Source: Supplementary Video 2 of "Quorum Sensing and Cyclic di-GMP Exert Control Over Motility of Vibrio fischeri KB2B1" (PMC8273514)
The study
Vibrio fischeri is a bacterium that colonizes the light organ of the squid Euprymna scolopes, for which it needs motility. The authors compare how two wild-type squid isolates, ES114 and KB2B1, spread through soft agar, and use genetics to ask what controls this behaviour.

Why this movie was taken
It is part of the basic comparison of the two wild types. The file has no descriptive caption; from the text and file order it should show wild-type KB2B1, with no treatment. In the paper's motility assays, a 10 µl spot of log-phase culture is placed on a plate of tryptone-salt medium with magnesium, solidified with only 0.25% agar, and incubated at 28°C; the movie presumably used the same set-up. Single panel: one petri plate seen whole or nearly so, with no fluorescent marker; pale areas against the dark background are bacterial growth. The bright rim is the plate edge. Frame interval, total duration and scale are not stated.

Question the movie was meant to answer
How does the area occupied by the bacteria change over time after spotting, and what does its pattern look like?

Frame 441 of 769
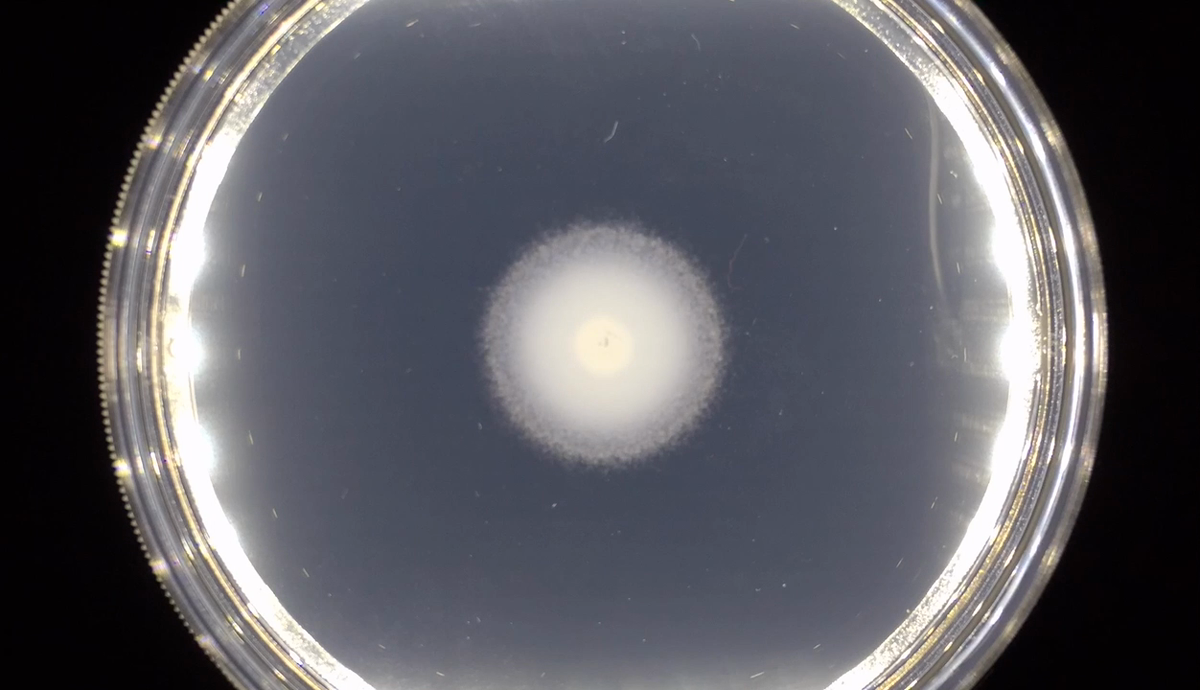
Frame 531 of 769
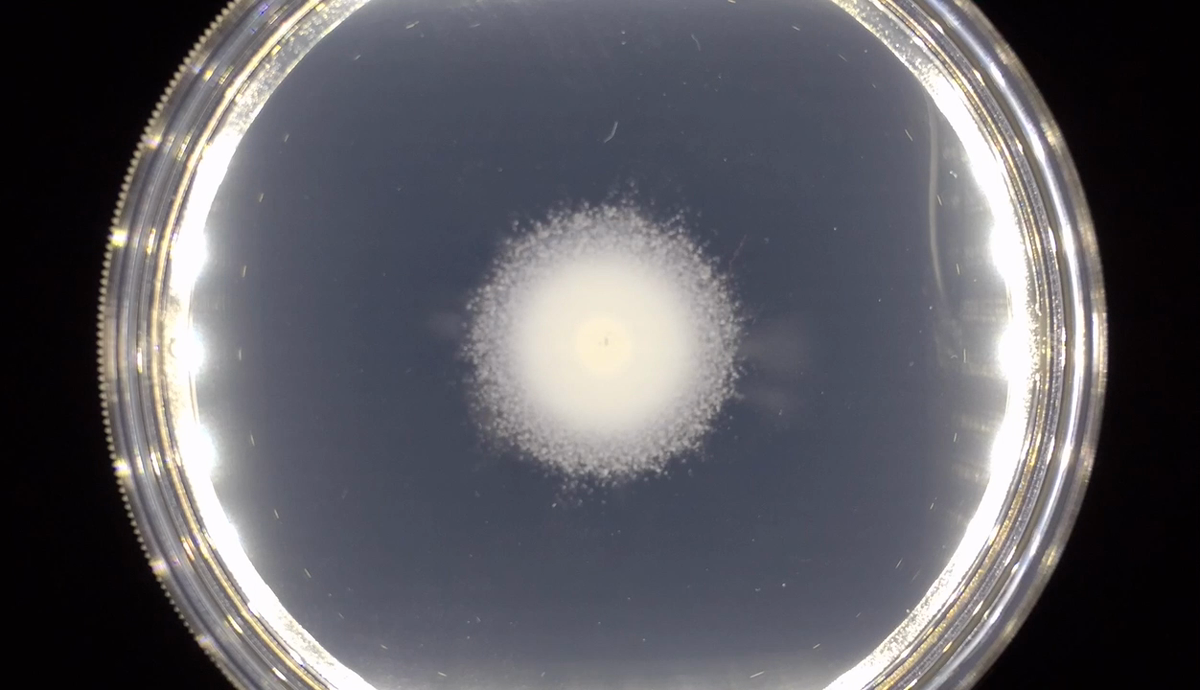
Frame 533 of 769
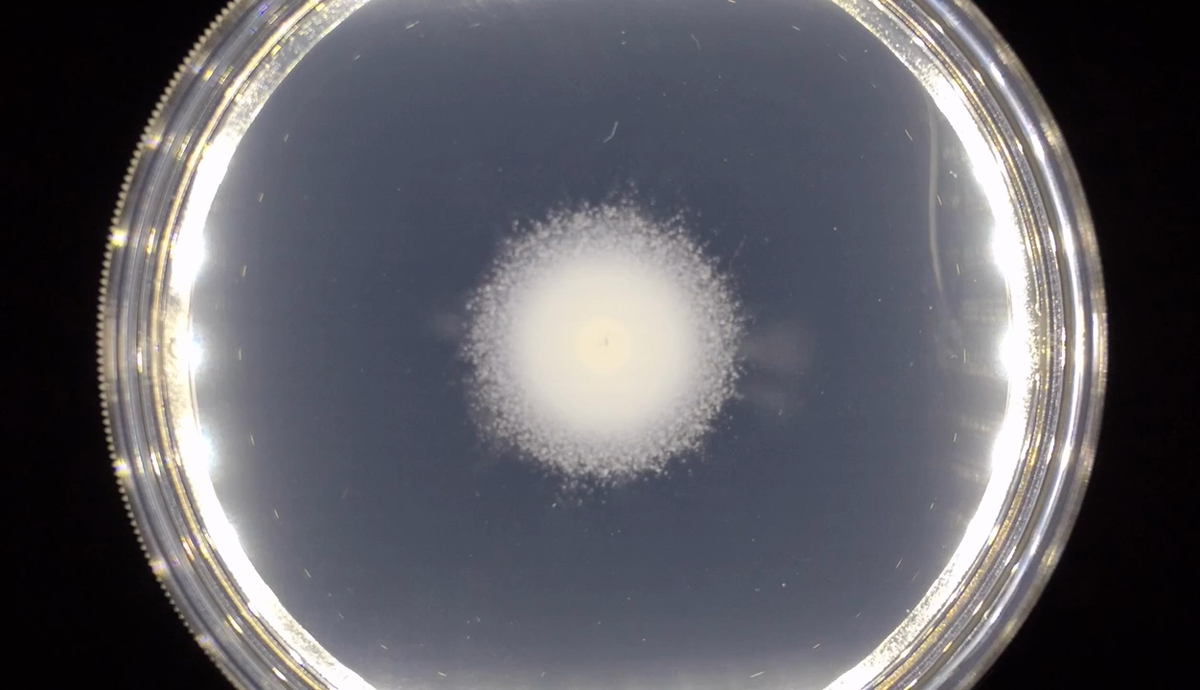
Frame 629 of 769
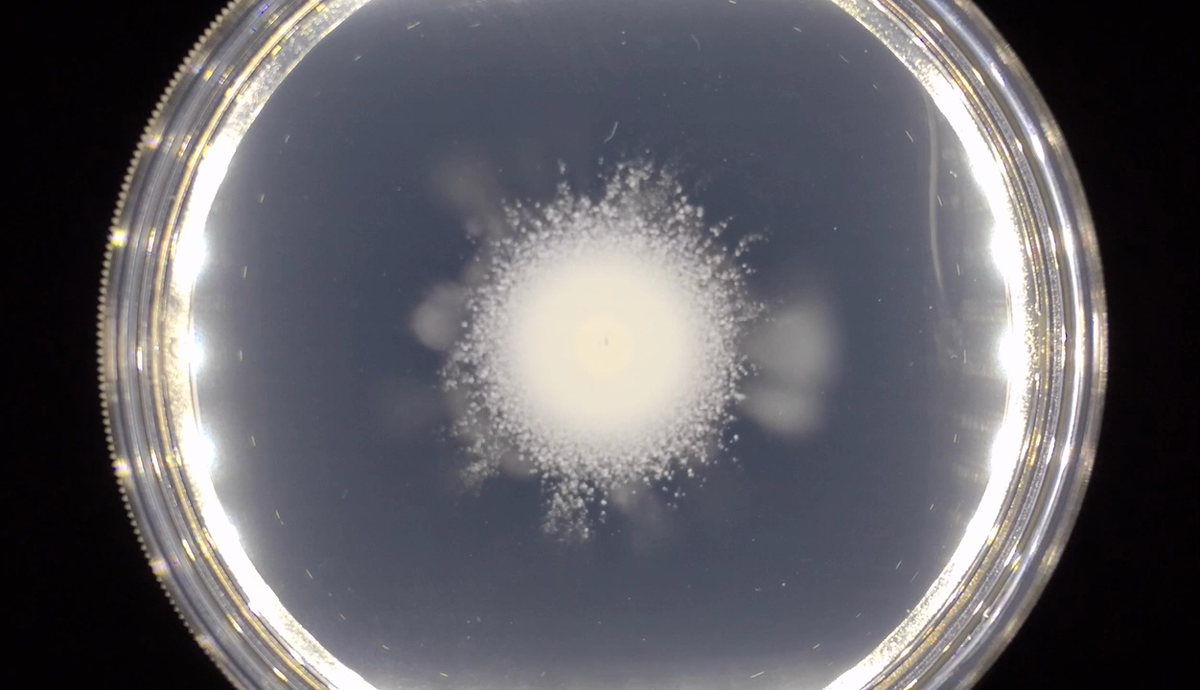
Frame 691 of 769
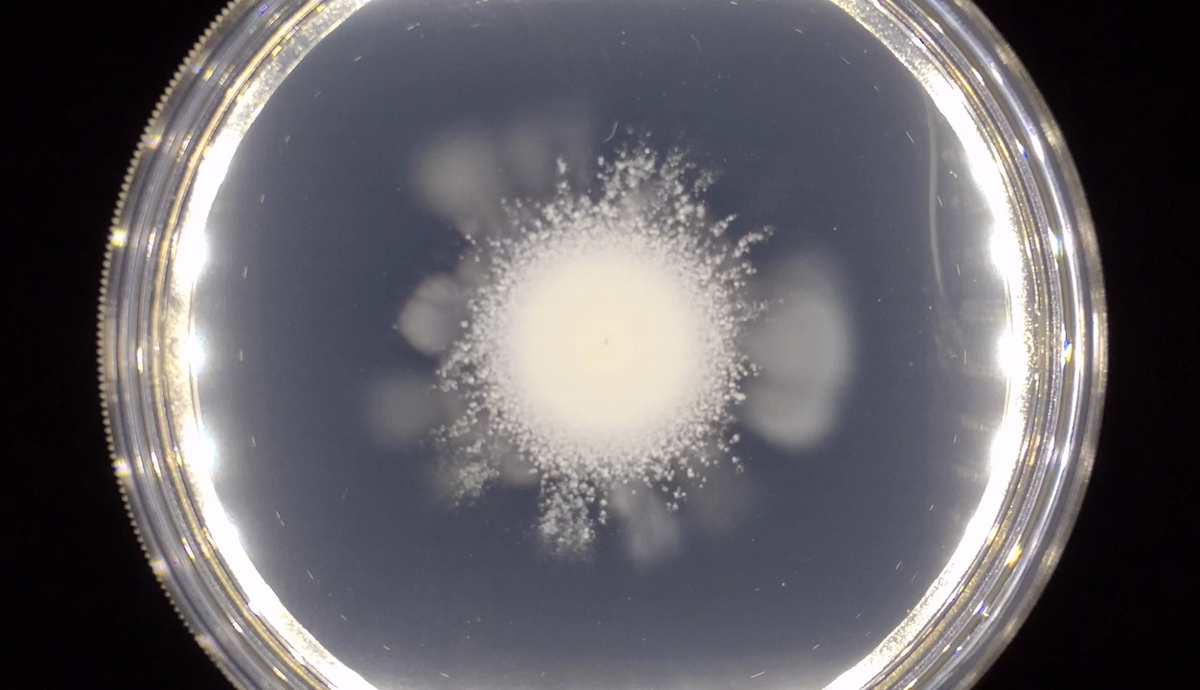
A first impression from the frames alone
Fan cells are far ahead of the colony before they become visible, which their later speed cannot explain. Seen: the paired hazes brighten almost in place over much of their length. When first clear they reach about half a colony radius past the clumped edge, and their tips then advance only at about the pace the main front had earlier. By eye, running that later speed backward never brings the tips back to the colony edge, because the main front was moving about as fast. Inference: the founders made an early, fast, invisible excursion at low density (sparse swimmers, a wet film, or the gel base) and only later grew dense enough to scatter light. The visible front may therefore badly underestimate how far pioneer cells have gone.

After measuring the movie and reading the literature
Hazy outgrowths brighten in place ahead of colony
On one plate, four of six hazy outgrowths around a slow bacterial colony became visible almost all at once over about 4-6 mm of open agar, as if thinly spread cells were already there and multiplied until they could be seen; faster-swimming mutants, which the paper isolated from such outgrowths, are the likeliest source, but how they got there is untested.

Two things cannot be settled here. The plate was not sampled, so cells ahead of the visible edge, and their genotype, are inferred. And the simplest version of the ordinary explanation, a lineage leaving the margin with constant random motility, failed: at every speed tried it missed the right upper haze's arrival times by 35 frames or more overall.

What is seen is solid on this one plate. In four of six lobes, 40-64 px of agar (about 4-6 mm) passes the same brightness within 16 frames, whichever background or reference is used; the colony's own early halo covers about 8 px in that time. The left lobe mostly advances as a tip and the bottom lobe is intermediate. In the right upper haze, 144-200 px appears within 12 frames, while the margin is near 130 px, and it then doubles every 19-22 frames at every radius from 156 to 212 px. That looks like cells already spread out and multiplying in place. The rate is noisier elsewhere, and in the bottom lobe it changes with radius. ES114's movie has no flares, so it only shows that the method sees a moving front.

The reader's interpretation is partly supported. That cells were ahead before they were visible is very likely. That later speed cannot explain it is weaker. The tip moves at 0.52 px/frame when first measurable and 0.27 later; only the second never meets the margin when run backward. And a brightness contour is not a cell: a steadily spreading, growing lineage pops into view and then slows. Started 36 px ahead of the margin, such a lineage fits within 12-17 frames. How it came to be ahead, by earlier escape, directed swimming or a quick dispersal that stalled, is untested.

The paper supplies the likeliest actor. It isolated cells from such flares as motile suppressors, which spread at about 1.3-3 mm/h radially by eye, roughly 0.3-0.7 px/frame on an inferred scale. I put this at about 65%, a stalled fast excursion at 20%.

The figures showing motility plates were viewed; none follows a flare in time. The supplementary plate images could not be opened. The nearest other paper opened, PMC5441876, models growth plus motility behind E. coli fronts. What is left as new is small: the way four flares on one plate appear.

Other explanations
1. A distinct fast excursion that later stalled (the reader's reading), about 20%. For: the flat first profile; margin-origin constant motility fails; the 0.8-grey edge moves only 204 to 212 px in frames 475-503; tips decelerate. Against: a source already ahead at ordinary speed fits within 12-17 frames; no image shows an excursion. Chemotactic transport was not modelled and could account for the source being ahead.

2. Liquid film or gel-base route, about 7%. For: hazes are blurred while puncta are sharp, so depth may differ. Against: no film or edge seen. Untested.

3. Satellite droplets or contamination, about 4%. For: upper-left haze is brightest about 50 px past the margin. Against: the right haze is continuous to the margin and fans out; all lobes border the colony.

4. Optical artefact, about 2%. Against: lobes become dense; the control sector stays below 2 grey beyond 164 px; the span hardly changes with reference.

5. Wild-type KB2B1 cells that kept swimming, not mutants: small (about 2%) but not excluded on this plate.

Inflow from behind may add to growth in any of these; the bottom lobe's non-uniform rate fits inflow.

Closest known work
Nearest: PMC8273514 (source; opened as listed). Same flares, isolated and shown to be motile suppressors. Left as new: only how they appear, on one plate (4 of 6 brighten together over 40-64 px).

PMC5441876 (E. coli selected for faster soft-agar migration; passages opened): fronts tracked optically, constant speed 'after an initial growth phase', growth-plus-motility model. Same principle; no flares or in-place brightening found in those passages.

PMC3948606 (V. fischeri soft-agar motility genes; passages opened): same assay in ES114, no flare kinetics found.

PMC11550295 (abstract and opening from the search only): theory that low-density spread sets front speed.

Searches were six, on titles and abstracts only, so absence is weak evidence.

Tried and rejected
Margin-origin constant-motility simulation, 8 speeds and 3 founder times: rejected. Point-source fits in 1D and 2D: poor, rms 0.34-0.38 in ln grey. My earlier wording that no special excursion is needed is therefore withdrawn. First margin tracker failed because the subtracted centre was negative, replaced in a check. A check's normalisation let late lobes into its reference ring, not used late. The 3-grey right-upper track in a check (222-228 px from frame 441) is background banding. Doublings near the margin are contaminated by puncta. KB2B1's main halo does not pop in; it moves out from 24 px (frame 57) to 92 px (frame 255).

